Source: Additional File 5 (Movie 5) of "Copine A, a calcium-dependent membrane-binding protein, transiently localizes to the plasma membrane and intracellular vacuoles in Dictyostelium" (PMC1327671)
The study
The authors identify copine genes in the amoeba Dictyostelium discoideum and characterise one of them, cpnA. Copines are soluble proteins with two C2 domains and an A domain. The authors express a GFP-tagged CpnA and image it in live and fixed cells to learn where it is in the cell.

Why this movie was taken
It is part of the live imaging of starved cells. Wildtype (NC4A2) cells expressing GFP-CpnA from the actin15 promoter, well above the native level and variably from cell to cell, were washed into starvation buffer on glass-bottom dishes. This is a small aggregate after 9.5 h of starvation. Single panel, greyscale; brightness is GFP-CpnA fluorescence. Laser scanning confocal, 60× water-dipping objective, one image every 2.5 s; 43 frames, so about 105 s if none are missing. No clock or scale bar is visible in the supplied frames. Prolonged laser exposure can damage these cells.

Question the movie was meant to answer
Where is GFP-CpnA within the individual cells of a starved aggregate, and does its distribution change over time?

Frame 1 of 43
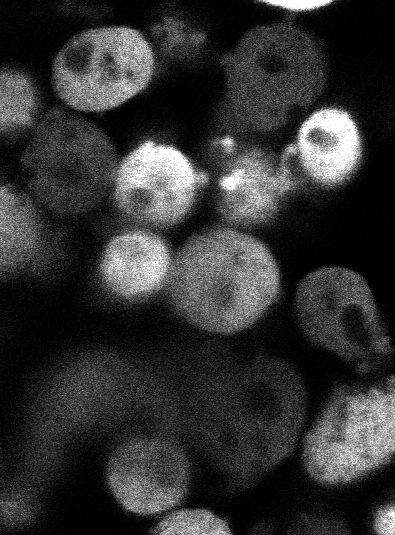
These starved Dictyostelium amoebae have entered development: having run out of food, they signal to one another with cAMP pulses, gather and adhere into an aggregate. CpnA is a soluble protein whose paired C2 domains, in copines generally, bind acidic phospholipids when calcium rises, while the A domain is thought to bind partner proteins. A rise in cytosolic calcium could therefore move CpnA from cytosol to membrane within seconds, and cAMP is known to raise calcium in these cells. Imaging every 2.5 s tests whether such shifts occur, and whether cells shift together or singly.

At this moment most CpnA is in the cytosol. GFP-CpnA fills the cell bodies fairly evenly, and no cell shows a distinct plasma-membrane rim, so little of it appears to be held there. The dark compartments that exclude it are probably vacuoles, though some could be nuclei; none has a clear labelled border. The large differences in brightness between neighbours mainly reflect uneven expression, and focal depth adds to them. One central cell has concentrated GFP-CpnA in a patch at its edge, with a smaller spot nearby; these could be protein at a protrusion, on membranes or in an aggregate. Many cells are rounded and few look elongated, so strong streaming is not evident here.

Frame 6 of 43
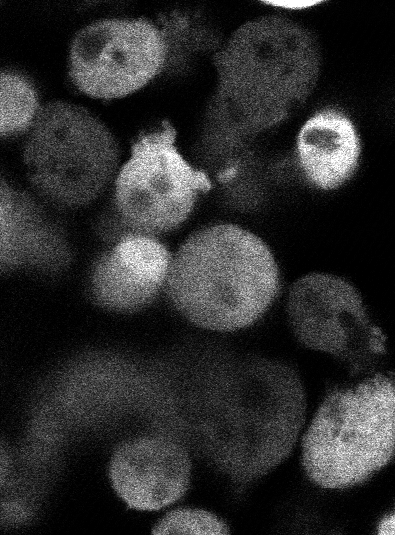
One cell appears to move part of its CpnA briefly onto membranes, inside the cell and then at its surface. In the bright cell left of the patch-bearing cell, cytosol in the lower and left part dims at 5 s while GFP-CpnA brightens in an irregular patch between the dark compartments. At 7.5 s the patch is gone, the cytosol has dimmed further, and a thin rim marks the upper and right edge; it is largely lost 2.5 s later. A short calcium rise that lets the C2 domains bind membrane lipids would fit this speed, but calcium is not measured and the clear rim lasts one frame. Most neighbours keep CpnA cytosolic, arguging against an aggregate-wide response.

The same cell then pushes a ragged protrusion from its upper edge and enlarges the knob on its right, by actin-driven extension or by blebbing; no actin marker separates them. GFP-CpnA fills both without obvious enrichment, and whether the rim and the protrusion are linked is open.

The patch-bearing cell fades together with its patch, so it has probably moved out of focus rather than released CpnA.

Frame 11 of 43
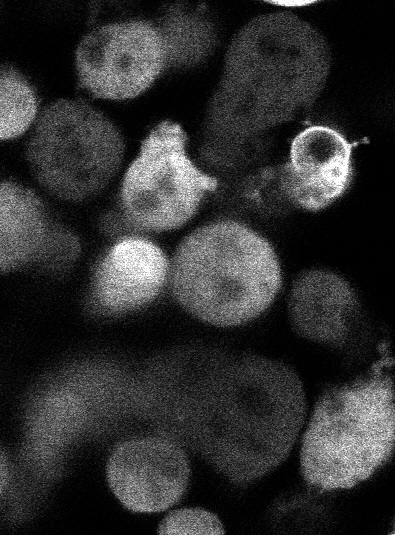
The brightest small cell on the right now moves much of its CpnA from cytosol to membranes. GFP-CpnA is still mostly diffuse there at about 15 s, lines the edge by 17.5 s, and forms a sharp rim that persists to 25 s, while the upper cytosol dims. That exchange points to redistribution of existing protein rather than new synthesis. Internal membranes take up CpnA too: by 22.5–25 s a bright cluster forms on the cell's right side around a small dark compartment. The large dark compartment gains no comparable border, so internal binding is selective. The lower lobe stays more diffuse.

Thin, knobbed projections, probably filopodia or retraction fibres, become visible after the rim forms and carry GFP-CpnA.

Neighbours keep CpnA cytosolic, and the first responding cell merely broadens its protrusion. This stronger, longer event supports the earlier rim and cell-by-cell timing. A calcium rise acting through the C2 domains remains the likely cause, but laser damage could also raise calcium in a single cell.

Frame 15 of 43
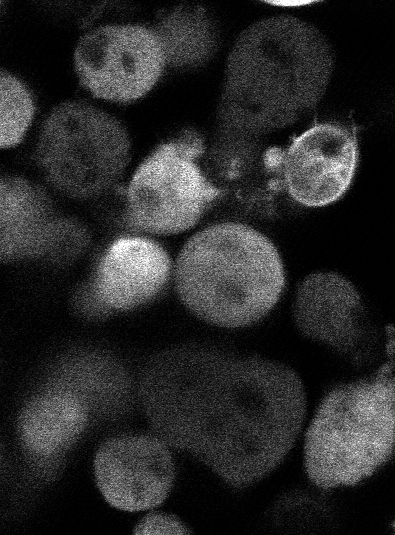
The responding cell now holds CpnA around most of its plasma membrane, including the lower lobe that lagged at 25 s. By 30–35 s its two lobes have become one oval with a nearly continuous rim, nearly 20 s after the rim first appeared, so this is a sustained response, unlike the first cell's brief one. The rim is dimmer than before, and the bright cluster on its right has faded. Some CpnA may be unbinding, although focus or bleaching could contribute. Curved strands stand out between the dark compartments, consistent with CpnA on internal membranes.

Round, smooth bulges appear on its left side from 27.5–30 s and enlarge. They are probably blebs filled with cytosol, since GFP-CpnA is diffuse in them without a clear rim. Calcium-driven cortical contraction could produce them, but so could laser injury.

Neighbours still keep CpnA cytosolic. The first responder's upper protrusion rounds and leans over without regaining a rim, so protrusion alone does not recruit CpnA.

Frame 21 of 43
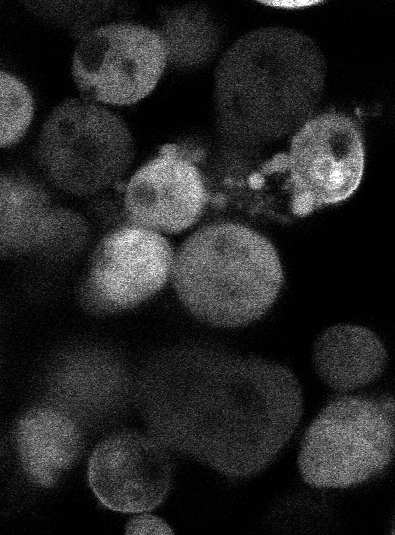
A third cell, the small round one at the lower left, now recruits CpnA to its membranes. GFP-CpnA is diffuse there at 40 s, outlines the edge by 42.5 s, forms a sharp rim at 45–47.5 s while part of the interior darkens, and is fading by 50 s. The touching large cell stays cytosolic, so the trigger again seems to act within single cells. Internal patches brighten along with the rim, supporting binding to internal membranes too. Falling calcium could explain the release, though calcium remains unmeasured.

The right-hand responder is losing its rim on the left, with CpnA more diffuse there, but keeps it on the right, and GFP-CpnA gathers around small internal compartments. The large dark compartment still gains no border, so internal binding is selective. One bleb moves away from the body, perhaps still tethered, another stretches out, and a new one swells below. Such blebbing keeps stress or laser injury plausible.

The first responder rounds up and withdraws its right-hand knob without regaining a rim.

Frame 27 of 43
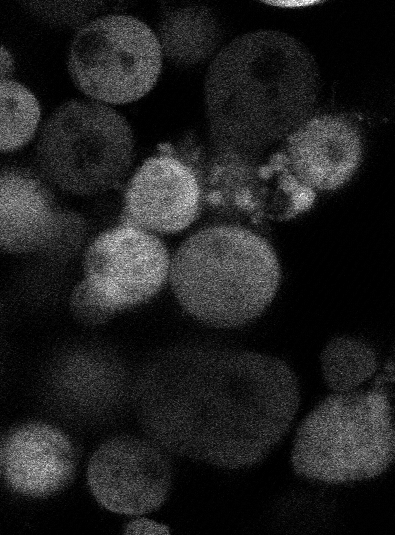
The right-hand responder now releases CpnA from its membranes, so even this long response reverses. Its remaining rim is still sharp at 52.5 s, weakens at 55 s and is largely gone by 57.5–60 s, roughly 40 s after it formed. The bright internal compartments fade over the same few seconds, which suggests that one cell-wide signal, probably falling calcium, controls both pools. GFP-CpnA is left diffuse, though dimmer; most of the field also dims now, so focus or bleaching contributes, and loss into blebs may too. The large dark compartment shrinks in view, by emptying or leaving the focal plane.

Blebs on its left side persist as a cluster of beads after the rim goes, so membrane-bound CpnA is not needed to maintain them. The cell body keeps its soluble GFP-CpnA and gives up its rim. In the same study, cells burst in water do the opposite, emptying their cytosol while labelled membranes remain, so outright lysis is unlikely here; milder injury remains possible.

The third responder is diffuse again by about 55 s, a much shorter response. No new cell recruits CpnA. A dimmer lobe, or an overlapping neighbour, lies against the bright cell below the first responder, and it too lacks a rim.

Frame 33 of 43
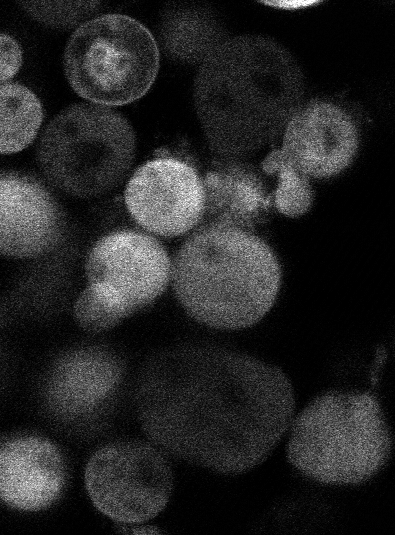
A fourth cell, the smooth round one at the upper left, abruptly moves CpnA from cytosol to membranes. GFP-CpnA is still diffuse there at 75 s, but one frame later it marks a thin, nearly complete rim and a bright central meshwork. By 80 s the rim is sharper, the meshwork has drawn into a compact cluster, and the cytosol between them has fallen to about 60% of its earlier level while a reference neighbour holds steady. Redistribution this fast fits C2-domain binding after a cell-wide calcium rise, still unmeasured. The central pool is stronger than in earlier responders and is probably clustered vacuoles: in fixed cells GFP-CpnA marks contractile vacuoles and endolysosomal organelles and was never seen in the nucleus [PMC6048903].

The cell just below it stays cytosolic, so the trigger again acts cell by cell. The new responder shows no blebs, so recruitment does not require blebbing, but laser stress remains possible.

The right-hand responder stays rimless while its lower-left protrusions consolidate into a rounded lobe, supporting separate control of shape and CpnA binding. Beside it, probably the same patch-bearing cell that faded at the start brightens back into view, its CpnA uneven but without a rim, which supports loss of focus earlier.

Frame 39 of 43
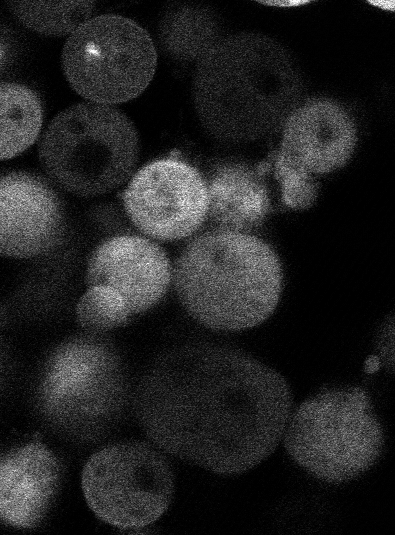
The fourth responder now releases CpnA from its plasma membrane. GFP-CpnA keeps a clear rim and a central cluster through 87.5 s, then both weaken abruptly at 90 s; by 92.5–95 s the rim is nearly gone and the once-dim cytosol is filled again, though only to about two-thirds of its level before the response. Some CpnA may therefore still be bound or out of the focal plane. The episode lasts about 13–15 s, which fits C2 domains letting go as calcium falls, though calcium is still unmeasured.

The internal pool does not clear completely. As the meshwork fades, one small bright spot emerges at 90 s, becomes brighter than the meshwork had been, and persists at 95 s. It may be vesicles or vacuoles drawing together while their CpnA unbinds slowly, or aggregated protein. This qualifies my earlier view that one cell-wide signal controls both pools: it could start release in both, but some internal CpnA outlasts it.

No other cell clearly forms a rim, so responses remain unsynchronised. The lower-right cell's thin projection gives way to a rounded bead, while the cell at the lower-left edge becomes ragged without a rim, so its surface remodels without visible CpnA recruitment.

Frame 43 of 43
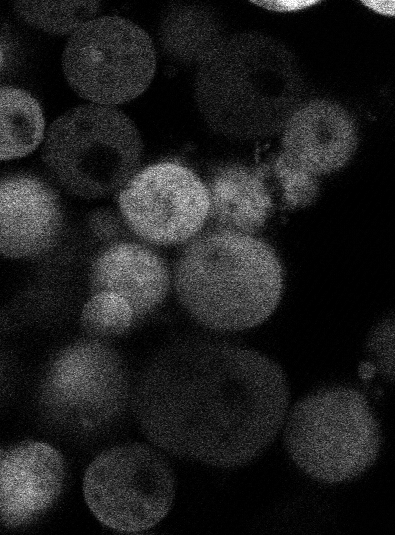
The fourth responder now gives up most of its remaining internal CpnA. The bright spot is still strong at 97.5 s, dims by 100 s and is only a faint patch at 105 s, roughly 10 s after the rim had almost gone. A permanent aggregate is now less likely; CpnA probably unbinds slowly from clustered vesicles, although the spot could also have drifted out of focus.

At the left edge, the cell below and beside it may be starting a fifth response: over the last two frames its interior darkens beside its compartment while the adjacent edge keeps its brightness and looks sharper. A dark compartment widening or coming into focus could look the same, and the movie ends too soon to tell.

Other cells keep CpnA cytosolic while changing shape. The lower-right cell absorbs its upper bump and the ragged lower-left cell smooths, without rims. Small fragments or thin processes lie beside the right-hand responder, so membrane shedding and laser stress remain possible.

Overall, CpnA is mainly cytosolic but moves reversibly to plasma and internal membranes in single, unsynchronised cells. Calcium remains the likely but untested trigger.

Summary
These starved amoebae keep most CpnA soluble in the cytosol, and single cells briefly move it onto membranes. One cell gathers CpnA in an internal patch at 5 s and shows a faint rim at 7.5 s. The bright right-hand cell forms a rim by 17.5 s, recruits CpnA to internal structures as well, and releases it by 57.5–60 s. A third cell responds from 42.5 s and is diffuse again by about 55 s. A fourth gains a rim and internal cluster at 77.5 s; the rim is nearly gone by 92.5–95 s, while an internal spot lingers until about 100–105 s. Another cell may be starting at 102.5–105 s.

Cytosol dims as membranes brighten and, in the fourth cell, refills to about two-thirds as they fade, so existing protein is redistributing. Calcium is the likely trigger, though it was not measured here. In companion recordings, cells burst in water keep GFP-CpnA on membranes, but not when EGTA removes calcium, and GFP alone leaves none. Touching neighbours stay cytosolic, so whatever the trigger, it acts cell by cell; calcium waves in aggregating cells are usually synchronous [PMC9300675], so a shared cAMP wave is not the obvious explanation. Cells meanwhile protrude, bleb and round up, often without recruiting CpnA.

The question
GFP-CpnA is mainly cytosolic, excluded from dark compartments, and its distribution does change: it moves reversibly to the plasma membrane and some internal membranes in individual, unsynchronised cells. The movie answers location and change clearly at this level. Compare frame 1 (diffuse) with frames 8–23 (right-hand cell), 18–21 (third cell) and 32–38 (fourth cell); frames 3–4 are weaker evidence, and frames 42–43 only suggestive.

It answers only partly which internal membranes are involved, since no organelle is marked; contractile vacuoles and endolysosomal organelles are candidates from fixed cells, where CpnA was not seen in nuclei [PMC6048903]. It does not show the trigger, and it cannot establish that native CpnA behaves this way, because expression is high and laser stress is possible.

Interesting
1. Internal binding is selective, and release can be slower there. The right-hand cell's large dark compartment never gains a border while nearby structures brighten. The fourth cell's spot grows brighter as its rim goes and outlasts it by roughly 10 s. Lipid composition or partner proteins may differ between membranes, or the membranes may be drawing together. Selectivity: moderately sure; slow release: one cell, focus uncertain. Test with contractile-vacuole, endosome and nuclear markers in z-stacks, and with C2 or A domain mutants.

2. Response length varies from one or two frames to 40 s. After cAMP, calcium is reported back to normal by 19–25 s [PMC6048903], which would suit the third and fourth cells but not the longest. Calcium signals may differ in size or clearance between cells, or the longest may reflect injury, though not bursting, since that cell kept its soluble CpnA. Fairly sure of the variation, unsure of the cause. Test with simultaneous calcium imaging, cAMP pulses and varied laser dose.

3. Only the longest response came with conspicuous round blebs, and they persisted after release; the first cell pushed out a ragged protrusion just after its rim, while the third and fourth stayed smooth. Strong signalling or damage could drive both. Low confidence, from few cells. Test with myosin inhibition, a viability dye and *cpnA*-null cells carrying another membrane reporter.

